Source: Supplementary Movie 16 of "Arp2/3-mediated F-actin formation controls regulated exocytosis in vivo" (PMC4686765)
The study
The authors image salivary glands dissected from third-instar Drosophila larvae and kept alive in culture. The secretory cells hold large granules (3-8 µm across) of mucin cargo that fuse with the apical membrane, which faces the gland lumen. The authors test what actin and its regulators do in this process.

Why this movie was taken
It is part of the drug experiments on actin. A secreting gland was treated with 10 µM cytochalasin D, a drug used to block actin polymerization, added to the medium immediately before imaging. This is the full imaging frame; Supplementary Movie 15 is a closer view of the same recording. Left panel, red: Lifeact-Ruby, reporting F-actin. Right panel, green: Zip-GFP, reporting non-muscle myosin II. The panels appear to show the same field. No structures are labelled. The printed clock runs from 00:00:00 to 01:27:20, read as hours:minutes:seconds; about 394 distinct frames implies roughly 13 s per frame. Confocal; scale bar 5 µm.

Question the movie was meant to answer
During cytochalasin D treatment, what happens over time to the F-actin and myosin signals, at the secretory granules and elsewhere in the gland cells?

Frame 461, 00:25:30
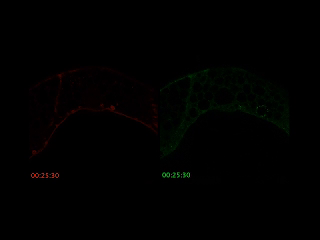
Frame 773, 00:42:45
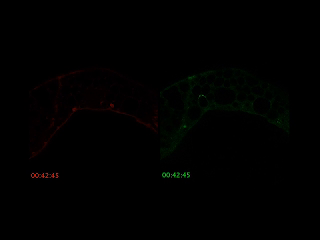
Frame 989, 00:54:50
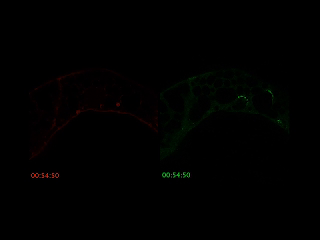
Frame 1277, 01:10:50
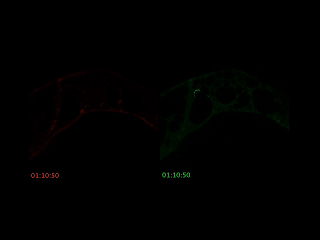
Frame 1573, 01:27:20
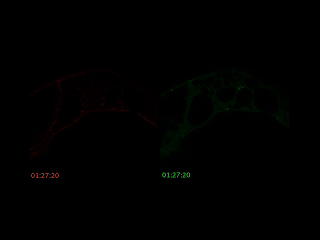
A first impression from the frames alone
Granule merger is repeatedly followed by a local myosin II cap, often on the side where membrane was added. Seen: several times the wall between two granule voids is lost, and minutes later Zip-GFP appears as dots, then an arc (about 29 then 31, 46 then 50, 67 then 69:30, 76 then 78 min). No Lifeact coat of similar strength matches. Known: in untreated glands active Rho1 on the fused granule drives actin assembly and myosin activation in parallel. Inference: each fusion may restart a membrane signal whose myosin branch works without bulk actin, so a granule can go through repeated recruitment cycles instead of one.

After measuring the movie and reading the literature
Some granule mergers are followed by new myosin
In one fly salivary gland treated with an actin-blocking drug, five mergers seen between secretory granules were each followed two to four minutes later by a fresh arc of the motor protein myosin, but a broader count of sudden granule enlargements found this only five times in nine, so a causal link is untested.

What could not be tested comes first. There is no Rho sensor, membrane marker, inhibitor, 3D stack or second cytochalasin gland for this question, and I did not score events blind. Cause and mechanism are therefore open.

Fly salivary granules normally fuse with the apical membrane, gain actin and then myosin II, and are squeezed empty; untreated Movie 8 shows one such event. The paper reports that under cytochalasin D granules swell, fuse with each other and gain no actin coat.

The first reader proposed that mergers are followed by new myosin caps. By eye, 5 of 5 mergers that I followed in three granules of this one gland were succeeded by a new myosin arc within 2 to 4 min. Movie 15 shows two of them enlarged, but it is the same recording. This set was chosen knowing the arcs. A threshold count is more sober: 5 of 9 area steps were followed by a whole-rim onset, 4 were not. In reverse, 7 of 8 onsets had a merger before them (5 by threshold, 2 by eye), 1 did not, and at least three further rings have none identified. The lag test is significant in the right and left granules and not in the middle granule or the Movie 15 trace. The central dark body shows no area step, which argues against focal drift, though its rim picks up neighbours' myosin.

Two details are weaker than first stated. The arc lies clearly on the joined side in only 1 of 5. And Lifeact could be measured in one granule only, where it does not follow two myosin coats but rises later.

I withdraw contraction as a finding. The void shrank in 6 of 6 chosen windows, but the windows favour shrinkage, a bright rim biases the mask, the myosin level does not predict shrinking at short lags, and the granule once grew while coated.

A pulsing system independent of mergers explains the onsets without one; the quiet stretch before the 46.5 min merger speaks against it. Swelling as trigger cannot be separated from fusion. Hidden residual actin is likely. In latrunculin, rings form without a Lifeact coat but linger, so the full cycle did not repeat there.

Supplementary Fig. 5b prints the repeated rings without comment. The nearest later paper opened describes Rho1-driven actin and myosin branches on fused vesicles and says F-actin is needed for myosin. I found no printed link between granule-granule merger and new myosin, but Segal 2018 and Rousso 2016 could not be read. What may be new is only the timing link, in one gland.

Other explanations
Probabilities overlap and are judgements.
A. Intrinsic actomyosin pulsing on stalled granules, mergers falling between pulses (0.3). For: first three right-hand peaks about 5 to 6 min apart; onsets without a merger (83.7; rings at 25, 29, 52). Against: the quiet stretch of the right granule before 46.5 min.
B. Reverse cause: clustering of myosin into a cap bares or strains the membrane and permits the next merger (0.15). For: the first two right-hand mergers come as a ring clears to a cap. Against: 46.5, 66 and 74.7 min mergers occur on rims with little myosin.
C. Focal drift makes false mergers (0.05 for the whole set; higher for single steps). For: one plane; the central body shrinks after 70 min. Against: it has no area step at the mergers.
D. Swelling, not fusion, is the trigger (0.15, part of the 0.4 above). Not separable here.
E. Hidden residual actin carries the myosin (0.6, compatible with all). Against nothing measured; Lifeact was measured in one granule only.
F. Chance plus selection (0.2). For: unblinded choice, window set afterwards, 5 of 9. Against: left and right lag tests.

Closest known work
Nearest opened: PMC4686765 (source) prints the repeated rings of this granule and states compound fusion separately. Left as new: only the timing link, counted in 3 granules of one gland.
PMC10501449 (opened by keyword passages): same gland; active Rho1 on the fused vesicle starts formin and ROCK/myosin branches; compound exocytosis in BAR-protein knockdowns; states, citing Rousso 2016, that F-actin is essential for myosin II localisation. It differs in having no renewed myosin after vesicle-vesicle fusion in those passages.
PMC7348895 (opened, keyword passages): secondary fusion to persisting granules; no renewed myosin found.
PMC10038153 (opened, keywords gave no match; abstract only): Swip-1 and actomyosin.
PMC4359923, PMC5865161, PMC4759631 (abstracts only): myosin on fused lamellar bodies; myosin oscillations in follicle cells, relevant to rival A.
Unread: Segal 2018 (PMC5940311, not in the open collection) and Rousso 2016 (not found). Either could already report repeated Rho/myosin cycles.

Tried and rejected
Discarded tracks: lenient threshold; a track locked on a neighbour before 5.5 min; right granule after 70.5 min, leaked into lumen; Movie 15 area jumps after 14.5 min, a neck opening and closing in the mask. The middle track starts at 75, after its merger, so that step could not be detected automatically. Red-green registration in Movie 16 was poor (r 0.19), so its red rim trace is unused. The myosin census merges static boundary signal. My earlier claim that the granules contract was withdrawn: windows were chosen, the mask is biased by a bright rim, and level-versus-rate correlations are not consistently negative. My earlier statement that rim Lifeact stays flat at 5 to 7 was narrowed, since it rises late. Bleaching and splicing were rejected as causes of the arcs.

